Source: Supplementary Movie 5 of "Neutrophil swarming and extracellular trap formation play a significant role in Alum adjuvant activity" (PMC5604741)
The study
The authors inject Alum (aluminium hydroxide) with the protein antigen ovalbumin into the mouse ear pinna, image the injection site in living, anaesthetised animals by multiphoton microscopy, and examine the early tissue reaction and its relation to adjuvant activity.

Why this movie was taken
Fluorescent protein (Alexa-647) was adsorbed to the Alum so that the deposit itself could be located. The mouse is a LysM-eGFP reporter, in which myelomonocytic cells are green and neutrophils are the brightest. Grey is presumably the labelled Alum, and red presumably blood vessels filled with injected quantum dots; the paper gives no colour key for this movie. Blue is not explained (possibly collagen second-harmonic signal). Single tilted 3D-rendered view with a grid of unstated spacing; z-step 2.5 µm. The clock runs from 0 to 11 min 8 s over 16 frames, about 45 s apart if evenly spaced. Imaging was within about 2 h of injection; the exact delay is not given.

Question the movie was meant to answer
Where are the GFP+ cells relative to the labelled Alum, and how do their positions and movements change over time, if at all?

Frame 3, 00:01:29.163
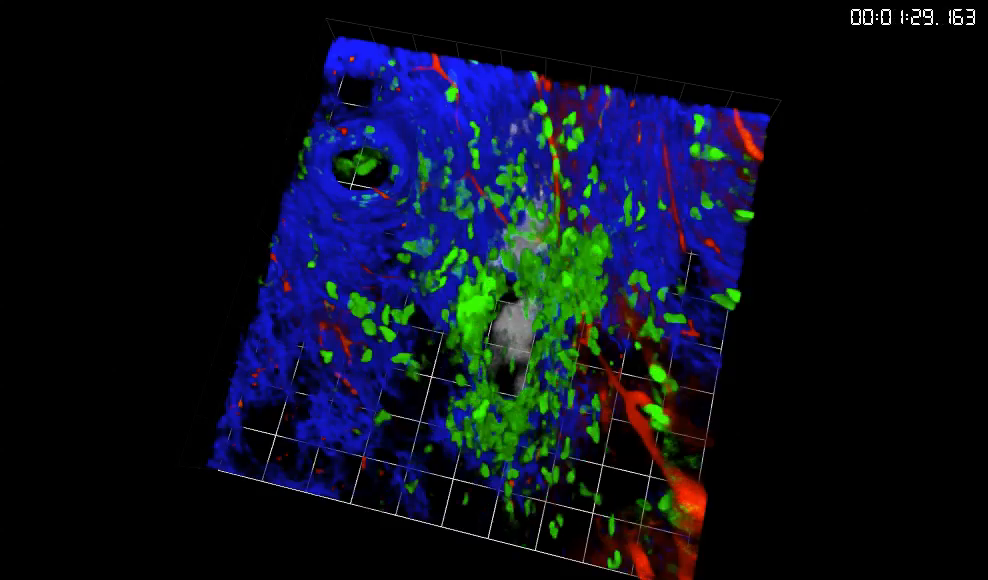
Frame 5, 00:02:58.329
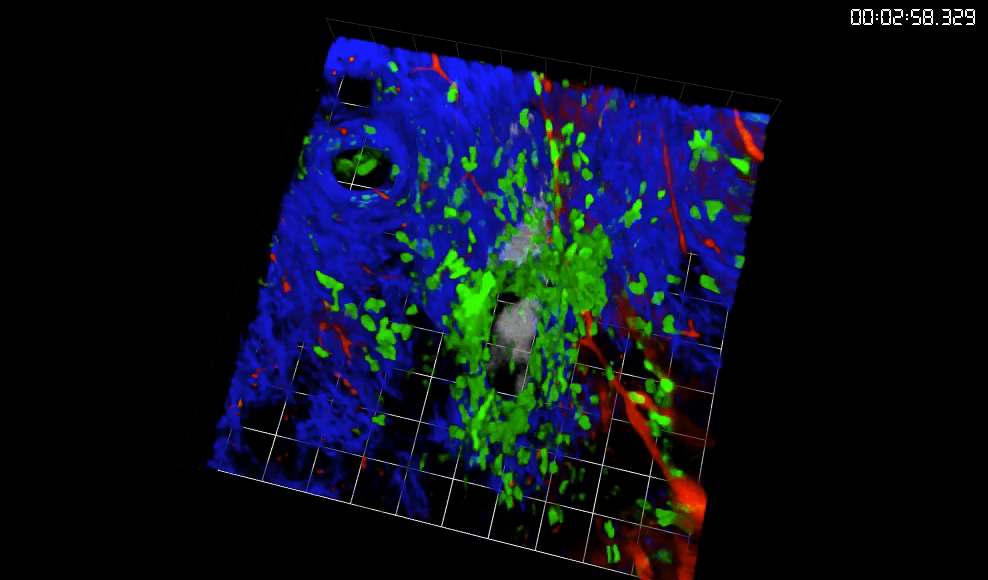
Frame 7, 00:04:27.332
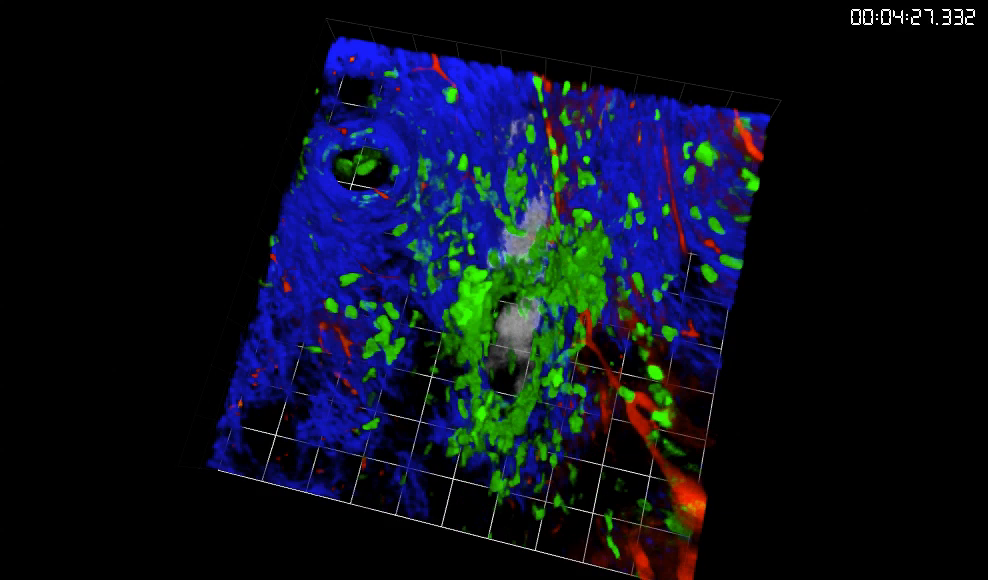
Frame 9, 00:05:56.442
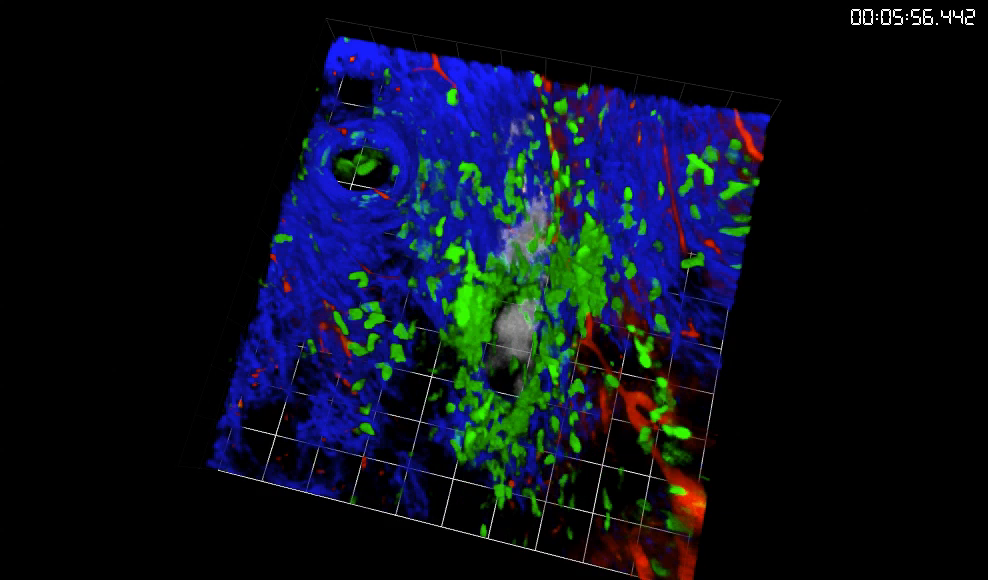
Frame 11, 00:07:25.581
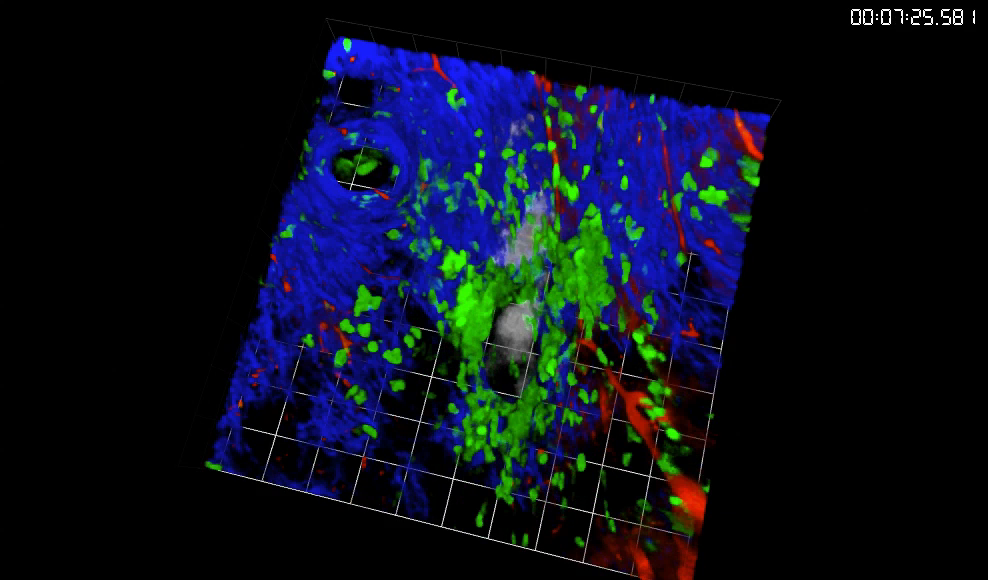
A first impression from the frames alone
GFP+ cells travel both ways on one branch, with meetings and an apparent turn-back. Seen: one cell leaves the collar end and meets another cell at the bend; a cell then climbs to the collar end, and cells later move back down. The tracer is interrupted under each cell and returns behind it. Known: neutrophils crawl back and forth in infected skin capillaries without emigrating (PMC4192594). Inference: the branch may be a patrolling or shuttling route, and encounters may trigger reversal. Because cells merged, identity at the turn is unresolved, and abluminal crawling is possible.

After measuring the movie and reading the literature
Neutrophils travel both ways along one skin capillary
Beside a vaccine-adjuvant deposit in mouse skin, one immune cell (probably a neutrophil) moved down a thin blood vessel, one then moved up it and more came down later; the two that met more likely passed than turned back, and the movie cannot show whether they were inside the vessel or on its outer wall.

What cannot be settled comes first. One rendered view cannot say whether the cells are inside the vessel or on its outer wall, and two cells that merge cannot be told apart afterwards. The evidence is one branch, one clear descending cell, one clear climbing cell, later overlapping descenders and one isolated meeting, in one movie; the other four cannot test it.

Next to the Alum swarm a thin branch, about 5-7 pixels wide, joins the collar of GFP+ cells to the bend of a larger vessel. The displayed tissue does not drift. A kymograph shows one cell descending from frame 3 to 6, a merger with a brighter cell at the bend in frame 7, one cell climbing from frame 8 to 12, and cells descending from frame 13. Steps average 14 pixels per 45 s. In frames 3-12 occupancy is nil 12 to 16 pixels to either side, so the cells follow the vessel; in frames 13-16 neighbours crowd in.

The reported turn-back is the weak part. In frame 8 two cells leave the meeting, one up the branch and one, overlooked before, down the other limb of the loop. Passing is much smoother than turning back (218 against 726; 300 of 300 jittered runs). Isolated cells elsewhere in this movie mostly keep direction (33 of 40 step pairs; 1 of 40 reverses). Against it: one large step is needed, cell size does not help, and Fig. 3d has an equal peak at cosine -1. I put passing at 75%. No cell is shown to shuttle, and contact-triggered reversal has no clear case.

The tracer darkens under each cell and returns, but a cell in front would look the same. The climber is wider than the branch and cells splay off it in frames 14-16; cell A, however, is narrow and centred, and on-branch widths overlap those of cells elsewhere. I favour the outer wall only modestly, 55% to 40%.

The paper reports motion straight towards and away from Alum but, in the passages read, never relates it to vessels; Fig. 3f shows elongated cells along thin vessels without comment. Both mechanisms are known in skin: pericyte pathways for extravasated leukocytes (reviewed in PMC6530229) and back-and-forth crawling in capillaries near S. aureus (PMC4192594). What is left as new is small: the Alum setting, and two-way traffic on one branch. A luminal version at a sterile deposit would be mildly new, and needs endothelial or pericyte labelling and the original sections.

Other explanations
1. Intraluminal capillary crawling, as in MRSA-infected skin (0.40). For: narrow centred cell A, elongated climber in frame 11 (length/width 2.6), tracer lost and restored. Against: side-by-side and off-axis cells in frames 14-16; the MRSA paper did not see it around sterile beads and saw no emigration, though Alum is a stronger irritant. The two cells meet where the vessel widens, so passing inside it is not excluded.
2. Turn-back at the meeting (0.25). For: identities merge; Fig. 3d caveat. Against: motion cost 3.3 times higher; 1 of 40 reversals among isolated cells. That contact triggers it: 0 clear cases.
3. Cells at another depth crossing in projection (under 0.05). Against: occupancy confined to the branch in frames 3-12.
4. Patrolling or shuttling by the same cell: 0 cells shown to return.
5. Drift, splices or display artefact (under 0.02): no drift, smooth steps.

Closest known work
Nearest: PMC6530229 (opened), a review describing Stark et al. (its ref. 33; primary paper not found or opened): in mouse skin, including LysM-eGFP mice, pericytes form pathways along capillaries and arterioles for rapid migration of extravasated leukocytes, via ICAM-1 and MIF. Same: skin, reporter, vessel-guided movement. Differs: TNF/fMLP, labelled pericytes. Left as new: only the Alum setting and two-way traffic with a passing on one branch.
PMC4192594 (opened): neutrophils crawl back and forth inside capillaries under 10 um around S. aureus beads, none emigrating, not noted with sterile beads; z-stacks showed they were inside. Differs: infection, position proven.
PMC9672103 (opened): abluminal motility within the venular pericyte sheath towards mast cells, TNF.
PMC8435793 (opened): LysM-EGFP ear infection; passages returned had nothing on vessel guidance.
PMC7589265 (abstract opening only): Alum draws neutrophils into human skin biopsies ex vivo.

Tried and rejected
Size and brightness as identity through the merge: A 72-87, B 91-95, climber 116-143, left-limb cell 114-125; does not decide. Tracer dimming as proof of a luminal position: a cell in front gives the same picture. On-branch cell width as a test of confinement: 9 on-branch against 705 off-branch detections overlap; does not decide. Vessel-width fits near s 50 in a check that locked onto the second vessel (centre 14.2) were not used. Repeats in other movies judged by eye only.

